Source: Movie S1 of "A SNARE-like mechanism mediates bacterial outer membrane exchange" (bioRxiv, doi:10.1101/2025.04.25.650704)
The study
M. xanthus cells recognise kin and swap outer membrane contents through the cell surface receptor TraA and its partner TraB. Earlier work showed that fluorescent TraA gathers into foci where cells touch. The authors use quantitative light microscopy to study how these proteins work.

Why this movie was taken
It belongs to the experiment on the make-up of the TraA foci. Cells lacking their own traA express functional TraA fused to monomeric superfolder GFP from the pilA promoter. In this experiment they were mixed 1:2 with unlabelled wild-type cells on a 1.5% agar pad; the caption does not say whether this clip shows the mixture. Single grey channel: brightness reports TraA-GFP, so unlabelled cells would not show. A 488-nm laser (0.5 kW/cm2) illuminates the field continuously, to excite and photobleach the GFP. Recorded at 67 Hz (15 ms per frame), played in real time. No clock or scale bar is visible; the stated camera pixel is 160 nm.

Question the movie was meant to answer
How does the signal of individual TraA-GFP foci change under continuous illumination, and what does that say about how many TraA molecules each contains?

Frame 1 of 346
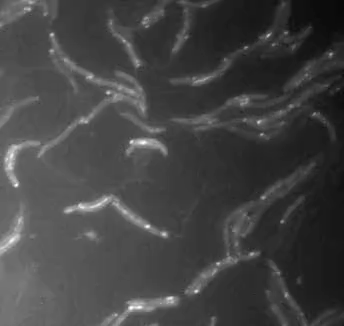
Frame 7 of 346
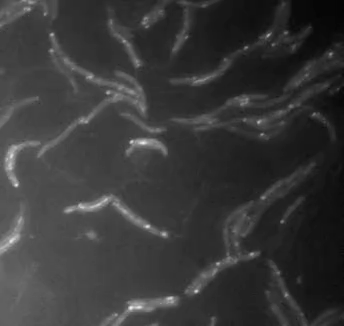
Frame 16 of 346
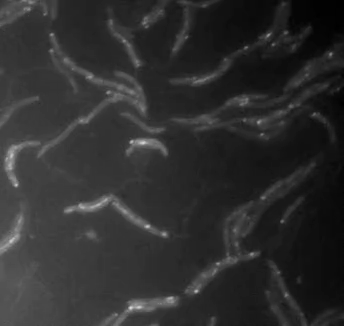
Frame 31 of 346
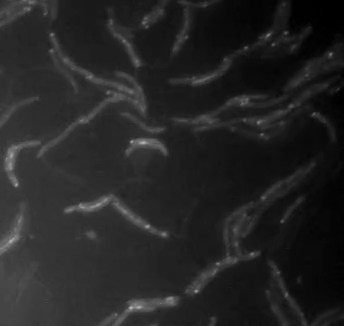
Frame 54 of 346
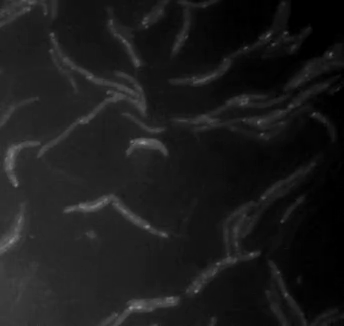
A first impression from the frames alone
A thin, very faint curved line continues from the pole of the chain. In the close-ups a narrow line, much dimmer than any labelled cell, starts at or near the chain's pole and runs for about a cell length or more over apparently empty pad. It keeps its shape and stays faintly traceable to about frame 214-223, after much of the haze has gone. The notes do not mention it. It could be a slime trail carrying outer membrane and perhaps TraA-GFP, an outer membrane tube, an unlabelled wild-type cell seen by autofluorescence, or an out-of-focus cell. Myxococcus slime trails are known to carry outer membrane material, so receptor left behind in a trail is possible. If the line is a wild-type cell, it would suggest that this clip shows the mixture. Its identity is inference.

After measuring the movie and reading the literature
Faint line is probably an unlabelled neighbouring cell
One faint line running from the end of a chain of glowing bacteria is most likely an unlabelled wild-type bacterium deliberately mixed in, because the paper's own brightfield picture of the same field shows a cell starting at that spot.

Myxococcus cells carrying TraA-GFP were mixed with twice as many wild-type cells that carry no label. In Movie S1 the labelled cells glow and the others should be dark. The first reader noticed one very faint curved line leaving the lower pole of a labelled chain, and listed a slime trail, a membrane tube or an unlabelled cell.

Two tests that would settle it cannot be run. The published brightfield crop covers only the first 10 of the line's 47 pixels, and there is no recording of wild-type cells alone under this laser. Identity is therefore probable, and the source of the light is untested.

The line itself is real. It stands 4.65 grey levels above its surroundings, and 0 of 400 placements of the same path on open pad reached that. It is about 6.3 micrometres long and as broad as labelled cells, does not move, and loses its light at about the rate of labelled cells, more slowly than the haze. Each of its segments is broader than the five foci measured, unlike what a single 50-nm tube should give.

The paper's Fig. 2A is the same field: 10 of 10 foci register, 0.73 px rms. Its brightfield panel shows an ordinary rod beginning beside the chain's pole, with no visible label in the merge. Where the crop ends, the mapped rod is 1 px from the line; nearer the pole it is about 3.5 px away, as large as the registration error of the pole itself. The legend names the mixture. So the clip shows the mixture, and the line is best read as a wild-type neighbour, one of the reader's own alternatives.

Several measurements are weak or go against this. With a 3 px tolerance, 34 of 500 random segments match the stub's signal. Of five other unlabelled segments, three of five carry faint signal beyond chance at the mapped place, four of five with tolerance, one none. Faint light from unlabelled cells in general is thus not established. It could be native fluorescence, stray light or, for this cell, weak labelling. Transferred TraA-GFP is unlikely, since TraA was reported not to pass between cells.

Membrane left in slime trails is already published, and the far part of the line could still be one. The finding is ordinary: its use is to tie the movie to Fig. 2A and to warn that very faint signal here need not be TraA-GFP.

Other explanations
Very weakly labelled TraA-GFP cell (about 7%): same bleaching fraction as labelled cells; the merge cannot exclude a weak expresser. It would still be a cell.
Slime trail carrying membrane or TraA-GFP (about 4%): trails exist and the bleaching fits. Against: a rod with ordinary cell contrast stands at the line's start in brightfield and the line has cell width. The distal 37 px have no brightfield.
Outer membrane tube (about 1%): published tubes are about 51 nm wide; every segment of the line is broader than the 5 foci.
Haze scattered by a cell as the only light source: disfavoured, since line/haze ratio rises from 0.07 to 0.12-0.14 by frames 81-200, but the unknown black level makes this a weak test.
Scratch, noise or compression as the whole cause (about 1%): 0 of 400 null paths.

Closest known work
Nearest: the source preprint and its earlier version PMC12045341 (passages opened): same field and mixture, cell visible in Fig. 2A; differs only in not commenting on the faint line.
PMC6626042 (passages opened): TraA clusters against unlabelled partners, and TraA is not transferred, which argues against wild-type cells glowing with received TraA-GFP.
PMC3721248 (passages opened): outer membrane material in slime trails, and tubes about 51 nm wide; different reporter, and here brightfield shows a cell.
PMC9231254 (search abstract only): flavins give green fluorescence in another bacterium.
Left as new: nothing biological; only the link between the movie's faint line and the cell in Fig. 2A.

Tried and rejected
1) Bleaching as an identity test: separates line from haze but not native fluorescence from GFP. 2) A common shift that aligns the other unlabelled cells: best at 2,-3 px with weak signal, inconclusive; the stub prefers 1,2 px, a different direction. 3) Fixed-window peak test on mapped cells: swamped by bright neighbours. 4) Matched-distance null for stub and five other unlabelled segments: mixed, see above. 5) Four other movies: no usable mixture.

